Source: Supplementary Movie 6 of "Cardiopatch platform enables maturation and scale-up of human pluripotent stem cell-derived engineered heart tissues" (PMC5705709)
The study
The authors grow heart muscle cells from human induced pluripotent stem cells (line DU11) in a fibrin-based hydrogel held in a nylon (Cerex) frame. They make patches of several sizes, culture them free-floating on a rocker, and test their structure, electrical behaviour and contraction.

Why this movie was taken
It belongs to the scale-up part. It shows a Giga patch (36 × 36 mm inside the frame, 10 million input cells) after 3 weeks of culture, before isometric force measurement. It is an ordinary colour view without fluorescent markers; the patch is the thin translucent sheet inside the square frame. A ruler in cm lies along the top. The caption covers both unstimulated activity and electrical stimulation at 1 Hz; the first and last frames carry no label saying which is which, and whether more than one patch appears is unsure. Frame interval and playback speed are not stated.

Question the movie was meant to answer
How does a patch of this size behave mechanically when left alone and when stimulated electrically?

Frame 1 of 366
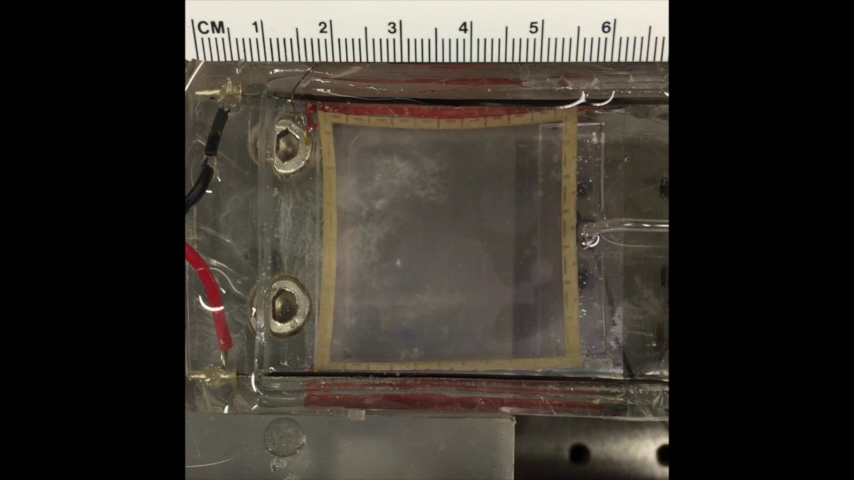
This is a sheet of human iPSC-derived heart muscle that has spent three weeks remodelling fibrin into a continuous tissue, and it is already pulling on its frame. The ruler-side and screw-side borders of the flexible nylon bow inward by about half a millimetre and the border opposite the screws slightly, so the tissue carries standing tension. The border farthest from the ruler looks nearly straight, perhaps because the frame is tilted or lies against the chamber wall there. The tension probably comes from cell-driven gel compaction and matrix remodelling, plus any active tone. The sheet spans the whole opening without a visible tear and is thin enough to see the chamber through it. The pale mottling probably lies on the chamber floor, since similar texture continues outside the frame, so I would not read it as cell density.

In such tissue, each action potential lets calcium in, triggers sarcoplasmic reticulum release and shortens the sarcomeres. Gap junctions carry excitation from cell to cell, so distant regions can contract almost together. Immature iPSC-cardiomyocytes often also fire spontaneously.

The wired conductors along two opposite sides are probably field electrodes. The experiment asks whether ten million input cells across 36 mm act as one muscle, alone and when paced at 1 Hz. A beat should deepen the bowing briefly. One frame shows the resting or contracted shape but cannot say which, nor whether pacing is on.

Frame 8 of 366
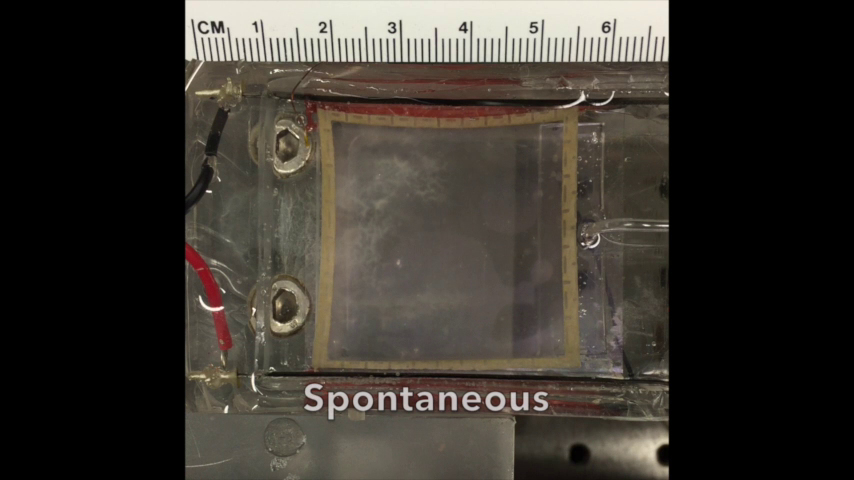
The patch is now labelled as beating spontaneously, so any activity here comes from the cells' own pacemaking and not from the electrodes, but its cardiomyocytes appear to be at rest. The mid-width between the screw-side border and its opposite grows by only about 0.2 mm, roughly half a percent, and the other axis by about 0.1 mm. The screw-side border slips outward by 0.2 to 0.3 mm along its middle and its half farther from the ruler and hardly at all near the ruler, while the opposite border stays in place. That looks more like a slight turn of the floating frame than a twitch; at most it is the last tail of a relaxation.

In diastole the cells should be holding calcium low, with SERCA returning it to the sarcoplasmic reticulum and the sodium-calcium exchanger exporting some. The inward bowing of three borders persists, so it reflects largely passive standing tension in the compacted matrix, perhaps with some active tone. No beat is visible yet, so the rate and rhythm are unknown.

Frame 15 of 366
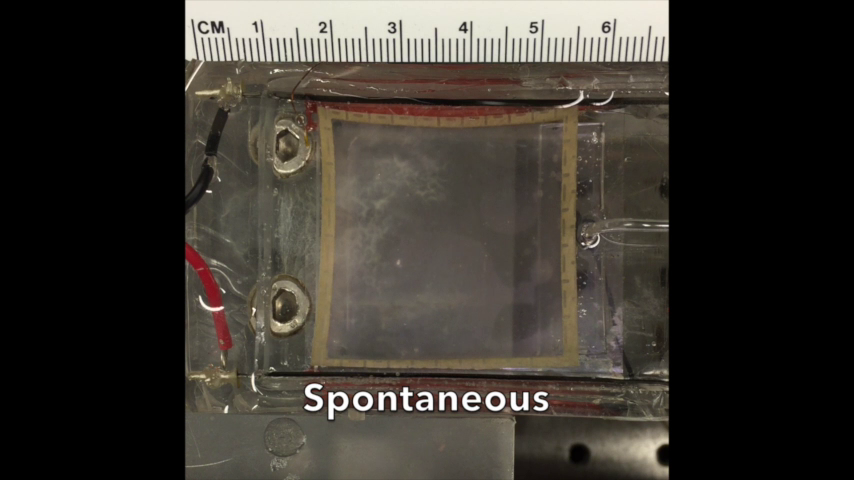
The patch shows no beat here and sits in a quiet interval between spontaneous contractions. What moves is the whole construct: the ruler-side border and the one farthest from the ruler both slide toward the ruler by about 0.1 to 0.2 mm, more at their screw-side ends, while the chamber stays put. Active shortening would draw opposite borders together and deepen their bowing, yet the spacing of both pairs holds within about 0.1 mm and the curvature hardly changes. The frame is therefore most likely gliding and turning slightly in the bath, pushed by fluid or by residual motion from an earlier twitch.

The sustained bowing shows that the tissue keeps its standing tension without a visible twitch, as expected of a compacted matrix with perhaps some resting tone. Quiet cells could be depolarizing slowly toward their next action potential, but nothing here reports voltage or calcium.

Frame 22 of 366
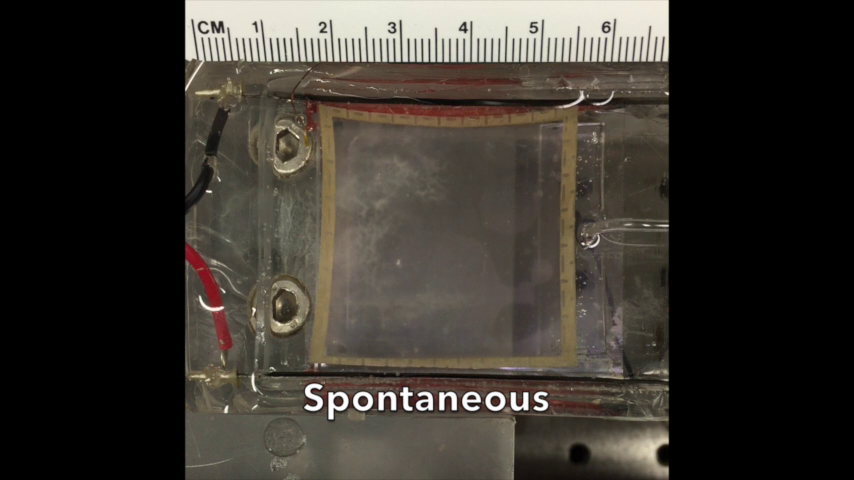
The patch is still in diastole, with no sign of shortening. The mid-width between the screw-side border and its opposite changes by less than 0.1 mm, and so does the other axis, so no measurable recruitment of cross-bridges is bending the nylon. The border opposite the screws slips about 0.2 mm toward them in its half farther from the ruler and not at all near the ruler, while the screw-side end of the border farthest from the ruler moves up to 0.3 mm toward the ruler. Opposite borders travel the same way, which is a slow drift and turn of the floating construct.

A contraction shared across the sheet through gap junctions should pull opposite borders together, quickly and with a distinct onset. Standing tension persists on the bowed borders, and the spontaneous rate is still unknown.

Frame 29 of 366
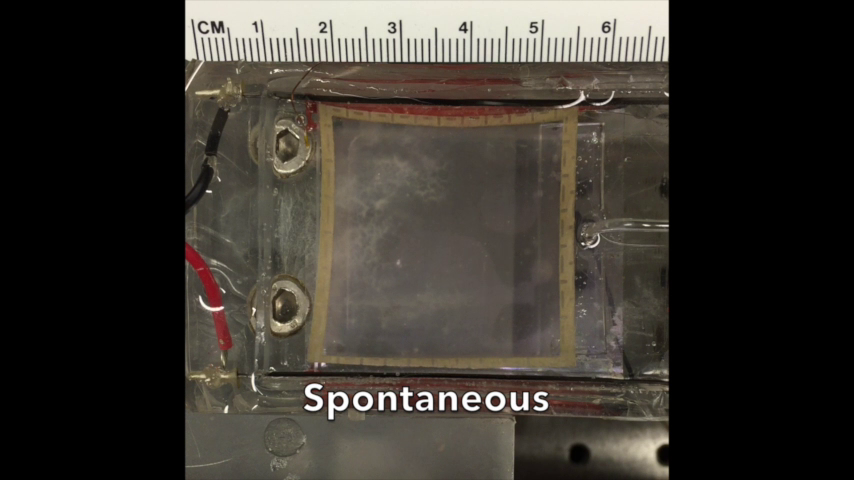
The patch still shows no beat, so its cardiomyocytes are probably in diastole, waiting for a spontaneous action potential strong enough to recruit the sheet. The tissue keeps turning slightly as a unit: the two corners farthest from the ruler move about 0.1 to 0.3 mm toward the screws, while the two ruler-side corners barely move. Because opposite borders keep their spacing, this is rigid rotation in the bath, not shortening.

The ruler-side border remains bowed by about 0.6 mm and the screw-side border more shallowly, so standing tension persists without a twitch. In models of strongly coupled pacemaker tissue, quiescent cells draw current from spontaneously active neighbours through gap junctions and can suppress their firing [PMC9750028]. That could lengthen the pauses in a sheet this large, but without a known frame interval I can't say how long this one is.

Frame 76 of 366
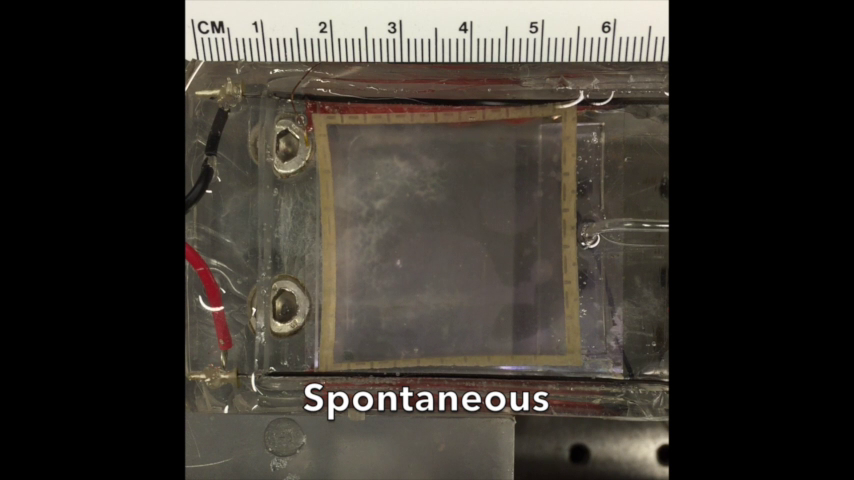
The patch gives a full spontaneous beat, so its own pacemaking can recruit the whole sheet. All four borders start to bend inward near frame 31. By frames 38–39 the mid-width across the screw-to-opposite axis has fallen from about 34 to 25 mm, roughly a quarter, while the other axis loses about 6%. Glints along the bent sides suggest that the frame also buckles out of plane, so projected width probably overstates true shortening. Opposite halves shorten within a few frames of each other, which fits an action potential spreading through gap junctions and releasing calcium nearly everywhere.

Re-lengthening is slower: about half complete by frame 43 and nearly complete by 49, as calcium is probably cleared, cross-bridges detach and the bent nylon stretches the tissue again. The patch then rests, almost still, from about frame 52 to 76. One beat cannot give a rate.

The construct comes to rest turned about 3 degrees against its earlier drift, with the two corners farthest from the ruler about 1 mm farther from the screws. An uneven twitch probably kicked the floating frame. The ruler-side border now looks flatter and the one farthest from the ruler slightly bowed, so the visible bow depends partly on tilt. Standing tension persists.

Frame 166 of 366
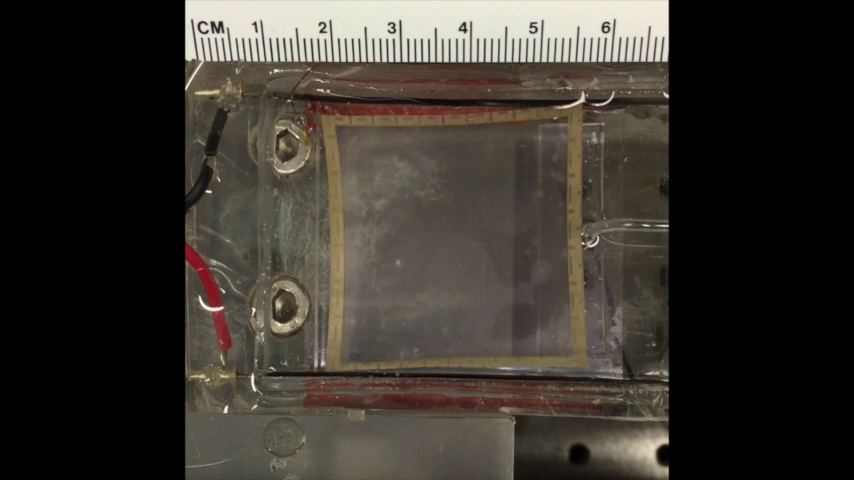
The patch beats twice more on its own, showing repeated spontaneous pacemaking that recruits the whole sheet. The first contraction starts near frame 86 and is shortest at 93; the second starts near 134 and is shortest at 141. Each takes the mid-width across the screw-to-opposite axis from about 34 to 25 mm, roughly a quarter, while the other axis narrows by about 7%. Glints along the bent sides suggest that the frame also buckles out of plane, so projected width overstates true shortening. With the earlier beat, the peaks lie about 54 and 48 frames apart, a somewhat variable rhythm of equally strong beats, as expected of intrinsic pacemaking.

Recruitment of both halves within a few frames fits an action potential spreading through gap junctions and triggering calcium release nearly everywhere. In the beat at 93 the frame twists, and the screw-side border bends latest near its far corner; uneven buckling could explain this as well as uneven muscle. Re-lengthening takes longer than shortening, about 90% complete some 10 frames after each peak, as calcium is probably cleared, cross-bridges detach and the nylon recoils.

The tissue rests with its standing bow between beats and ends about 1 mm farther from the screws. The label fades by frame 166, which doesn't establish that pacing has started.

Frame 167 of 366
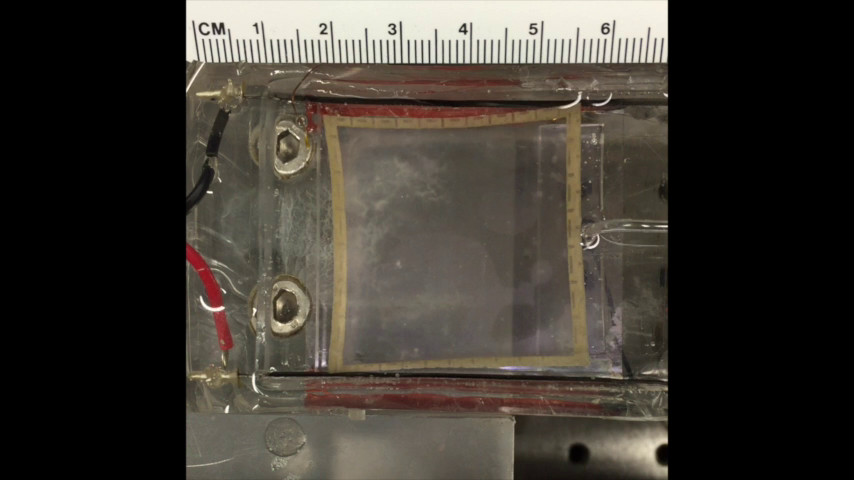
The same patch appears in a slightly different pose, but I would not count this as a beat. The image borders and chamber also jump slightly between these two neighbouring frames, which suggests a cut between recordings, so an unknown time may separate them and the change gives no contraction speed.

The screw-side border now lies about 0.4 mm farther from the screws, and the ruler-side border is slightly more bowed and about 2% shorter between its corners. The opposite border keeps nearly the same length. That could be a little active shortening caught early or late in a twitch, but tilt or a new resting position of the floating frame explains it equally well. The standing tension and intact sheet carry over.

If the cut starts the 1 Hz section, field pulses should depolarize the cardiomyocytes and replace their own pacemaking as the trigger. No label or captured response shows that yet; regularly repeating contractions would be the test.

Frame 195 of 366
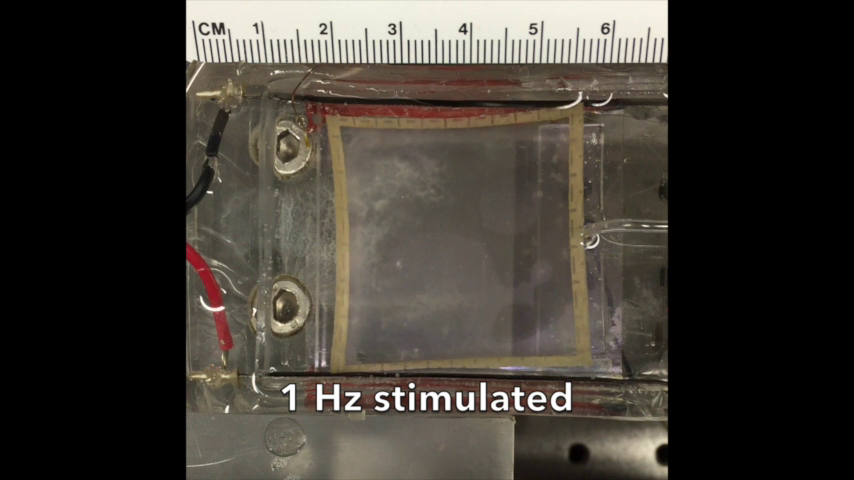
The patch now gives one strong contraction under the 1 Hz label, so a field pulse probably depolarized the cardiomyocytes and opened L-type calcium channels, triggering calcium release. Shortening begins near frame 175 and is only about 2% at 176. By frames 181–182 all four borders bend inward, and the mid-width across the screw-to-opposite axis is down by just over a fifth (roughly 7 mm), versus about 6% on the other axis. Buckling of the frame may exaggerate this, and its flexibility could explain the unequal axes. Both halves shorten together, through simultaneous capture, gap-junction spread or both.

Relaxation is slower, as calcium is probably cleared and cross-bridges detach: the patch is about half re-lengthened at frame 186 and near rest by 191–195, its standing bow intact. The twitch has nearly the same time course as the spontaneous beats, suggesting similar contractile machinery whatever the trigger, but it is smaller than their quarter shortening; pose, pacing history and calcium loading could each contribute. One beat cannot prove capture; regular repeats would. The pose at frame 167 was probably rest, since little changed by frame 172.

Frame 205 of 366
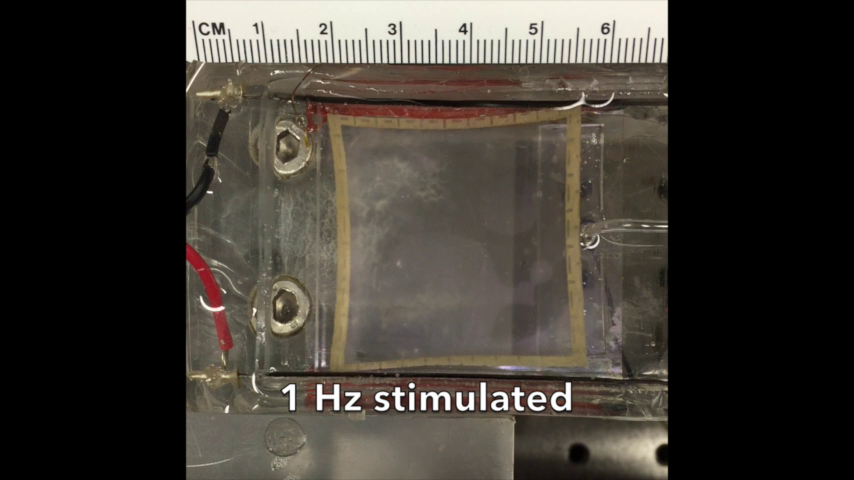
The patch rests in diastole until about frame 203, then starts a second contraction, probably as a new field pulse depolarizes its cardiomyocytes. The borders hold their standing bow and spacing until then. By frame 205 the screw-side border and its opposite have both moved inward, taking about 0.7 mm (2%) off the mid-width, and the border farthest from the ruler bows slightly more. Opposite sides approaching each other mark active shortening, not drift. The small amplitude and abrupt start suggest that calcium has just begun to rise and cross-bridges are still being recruited. The peak is not yet visible.

The previous paced twitch reached the same small shortening at frame 176, so the two onsets lie 29 frames apart, or 28 once a repeated image at 203–204 is discounted. That would match 1 Hz if the movie plays in real time at close to 30 frames per second, which is not stated. A second beat strengthens the case for capture, though more regular repeats are needed. The tissue also fully re-lengthened and rested in between, so at this rate twitches do not appear to fuse.

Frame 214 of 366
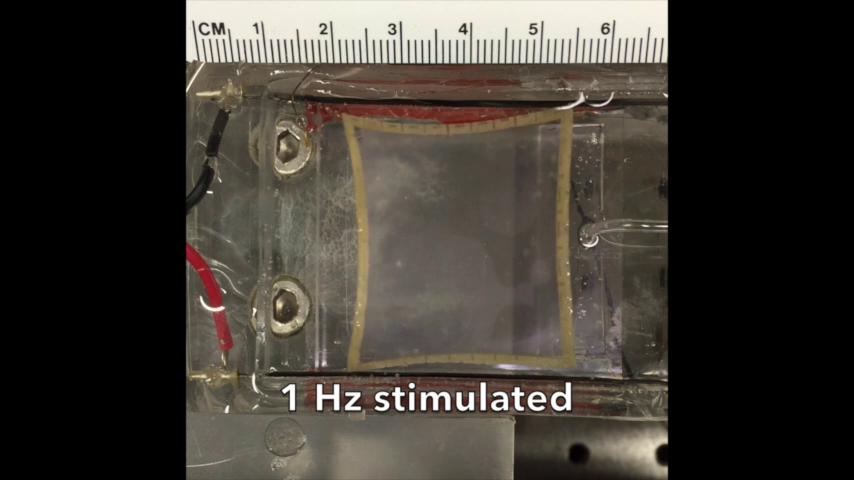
The patch completes its second contraction under the 1 Hz label and is already relaxing, so the calcium-driven activation that had just begun at frame 205 evidently recruited the whole sheet. All four borders bend inward together. The mid-width across the screw-to-opposite axis falls to its minimum at frame 211, about a fifth below its resting value, and by frame 214 about a third of that loss is recovered. Shortening along the other axis is about 6%. Glints again appear along the bent sides at the peak, so buckling probably still inflates the projected shortening.

The amplitude, about 7.2 mm, is within 0.1 mm of the first paced twitch, which suggests that calcium release and cross-bridge recruitment recovered well between beats. As calcium is probably being cleared, detaching cross-bridges let the nylon restretch the tissue. The screw-side border moves about one and a half times as far as its opposite, but the floating frame may simply be shifting as it bends, so I would not infer stronger muscle there. The similar repeat supports capture without proving it.

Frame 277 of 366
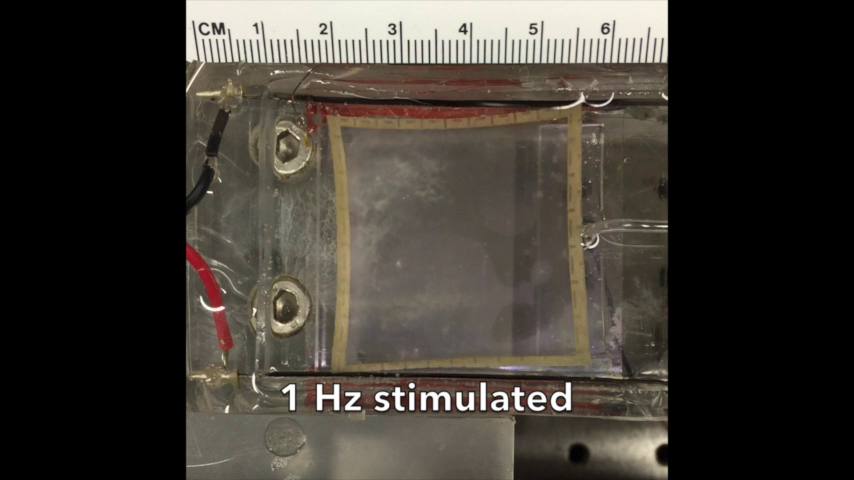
The patch contracts twice more, keeping the rhythm of its earlier beats under the 1 Hz label, so field pulses are probably driving it. Shortening begins near frame 232 and peaks at 239, then begins again near 260 and peaks at 267. Each time the mid-width across the screw-to-opposite axis falls by about a fifth (7.1 to 7.2 mm) and the other axis by about 5 to 6%. The onsets follow the beat near 205 at steady intervals of about 28 frames, far more even than the spontaneous peaks at 54 and 48 frames. That regularity, at nearly twice the spontaneous rate, makes intrinsic pacemaking an unlikely source.

Re-lengthening of the second beat is about a third complete by frame 270 and nearly complete by 277, with the standing bow retained. The nearly equal amplitudes and full diastolic return suggest that cardiomyocytes clear calcium and refill the sarcoplasmic reticulum between beats, without visible alternans or diastolic contracture. The screw-side border again moves more, though frame shift or flexibility remains a sufficient explanation.

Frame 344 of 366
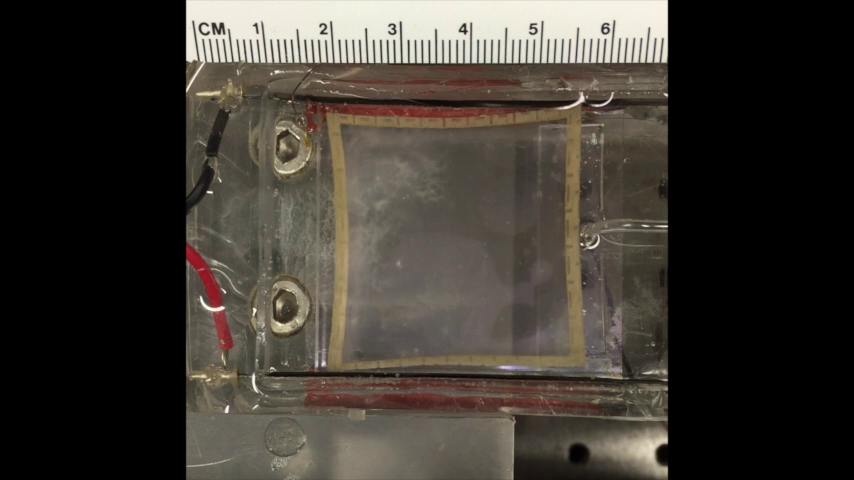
The patch contracts as one sheet twice more and is starting a third beat, so excitation-contraction coupling holds up through the series. Shortening begins near frames 288 and 316 and peaks at 294–295 and 322–323. The mid-width across the screw-to-opposite axis falls by about 6.9 and 6.8 mm, still about a fifth, and the other axis by about 5%. Since the first paced beat the shortening has slipped from about 7.3 mm, a decline near 6% that could be a slow rate-dependent fall in calcium release or a small change in the pose of the buckling frame. Re-lengthening is again slower than shortening, about 90% complete by frames 304 and 331, as calcium is probably cleared and the nylon recoils.

At frame 344 the screw-side border and its opposite have begun to approach and the border farthest from the ruler bows more, the start of another beat. The cycle stays at 28 frames with almost no jitter, which strongly supports capture. The fading label doesn't show that pacing stopped.

Between beats the mid-width returns to about 33.2 mm every time, so standing tension persists without evident diastolic contracture or tissue failure.

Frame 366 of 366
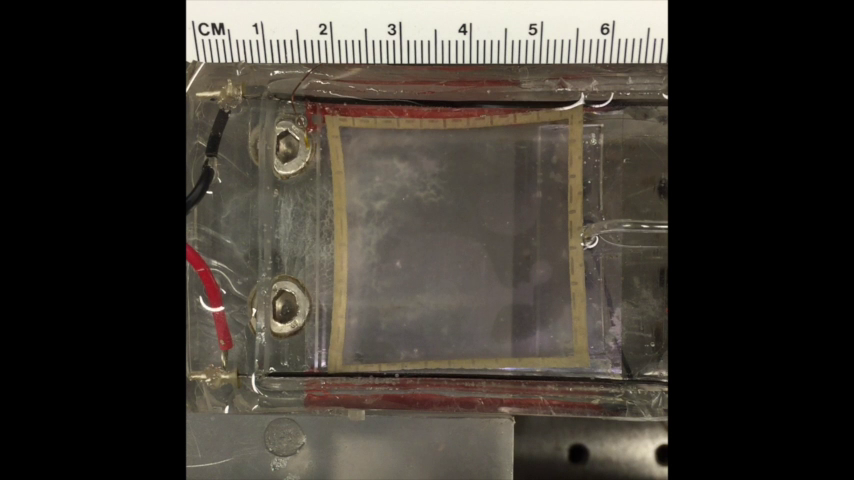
The patch completes another full twitch from the shortening that had begun at frame 344. By frame 348 about three quarters of the contraction is done, and at 350 the mid-width across the screw-to-opposite axis is shortest, about a fifth (6.9 mm) below rest, against about 5% on the other axis. Rapid shortening of the whole sheet fits nearly synchronous calcium release. Re-lengthening takes longer, about half complete at 355 and nearly complete by 362, as calcium is probably removed and the nylon recoils.

At frame 366 the mid-width is back at about 33.3 mm, its usual diastolic value in this series, and the bow persists, so the tissue ends intact and under standing tension. Onsets near 175, 204, 232, 260, 288, 316 and 344 make seven consecutive beats about 28 frames apart. This regularity, unlike the slower and less even spontaneous rhythm, makes 1 Hz capture very likely, although no pulse marker or stated playback rate verifies it.

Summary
The patch works as one muscle tensioned across a flexible frame. Compacted matrix keeps most borders bowed at rest. In each beat, presumed action potentials spread through gap junctions and trigger calcium release; shortening cardiomyocytes bend the nylon, which restretches the tissue as cross-bridges detach.

The patch rests through frames 1–30, then beats spontaneously three times, with peaks at frames 38–39, 93 and 141. The beats are equally strong: the screw-to-opposite mid-width falls each time from about 34 to 25 mm. Peaks lie about 54 and 48 frames apart. Slow turning and drift of the floating frame overlie the beats.

After the cut between frames 166 and 167, seven contractions peak at frames 182, 211, 239, 267, 294–295, 322–323 and 350, evenly 28 frames apart once one repeated image is discounted. The patch re-lengthens after each beat and ends at frame 366 intact and bowed.

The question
The movie answers it clearly in kind and partly in amount. Left alone, the patch beats spontaneously, slowly and somewhat unevenly, contracting across both halves each time. Under the 1 Hz label it beats about 1.8 times as often, with almost no jitter and full diastolic re-lengthening between beats.

The rate change and seven evenly timed beats strongly support 1:1 capture, but no pulse marker proves it. If 28 frames equal one second, the spontaneous rate is roughly 0.55 Hz. Projected shortening on the longer-moving axis is about 26% spontaneously and 21–22% when paced, against 6–8% and 5–6% on the other axis, but the frame buckles. Force, conduction speed and kinetics in seconds remain unmeasured here. In the paper's companion voltage map of a Giga patch, a wave from one corner crosses the sheet in about 0.15 s (captioned 30.1 cm/s), so contraction of the whole sheet within a few frames is plausible without simultaneous field capture.

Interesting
First, spontaneous beats shorten the patch more than paced beats (about 9 versus 7 mm) with nearly the same width at half height, about 8 frames. Paced shortening also slips by about 5%, from 7.3 to 6.9 mm, over seven beats. Longer intervals may allow more sarcoplasmic reticulum loading: a negative force–frequency relation has been reported for iPSC-cardiomyocyte monolayers [PMC7511828], though engineered heart tissue can show a positive one [PMC8410091]. Confidence is low to moderate, because the resting pose changed at the cut and the patch was about 2% narrower at rest afterwards. Isometric force with voltage and calcium imaging at 0.5–2 Hz would test this.

Second, the patch shortens about four times more along the screw-to-opposite axis, in spontaneous and paced beats alike. Cell alignment could contribute, but unequal frame stiffness, contact with the chamber or buckling may suffice. Confidence in a biological cause is low. Turning the patch, measuring force on both axes and mapping sarcomere orientation would separate these.

Third, no extra beats appear between paced ones, as expected if faster pacing resets intrinsic pacemakers. In other stem-cell-derived cardiac tissue, 1 and 2 Hz pulses were fully captured while 0.5 Hz pulses were overdriven by the faster native rhythm [PMC4735644]. Confidence is moderate. Stopping stimulation would reveal any recovery pause, and optical mapping would show whether spontaneous beats start at one focus.

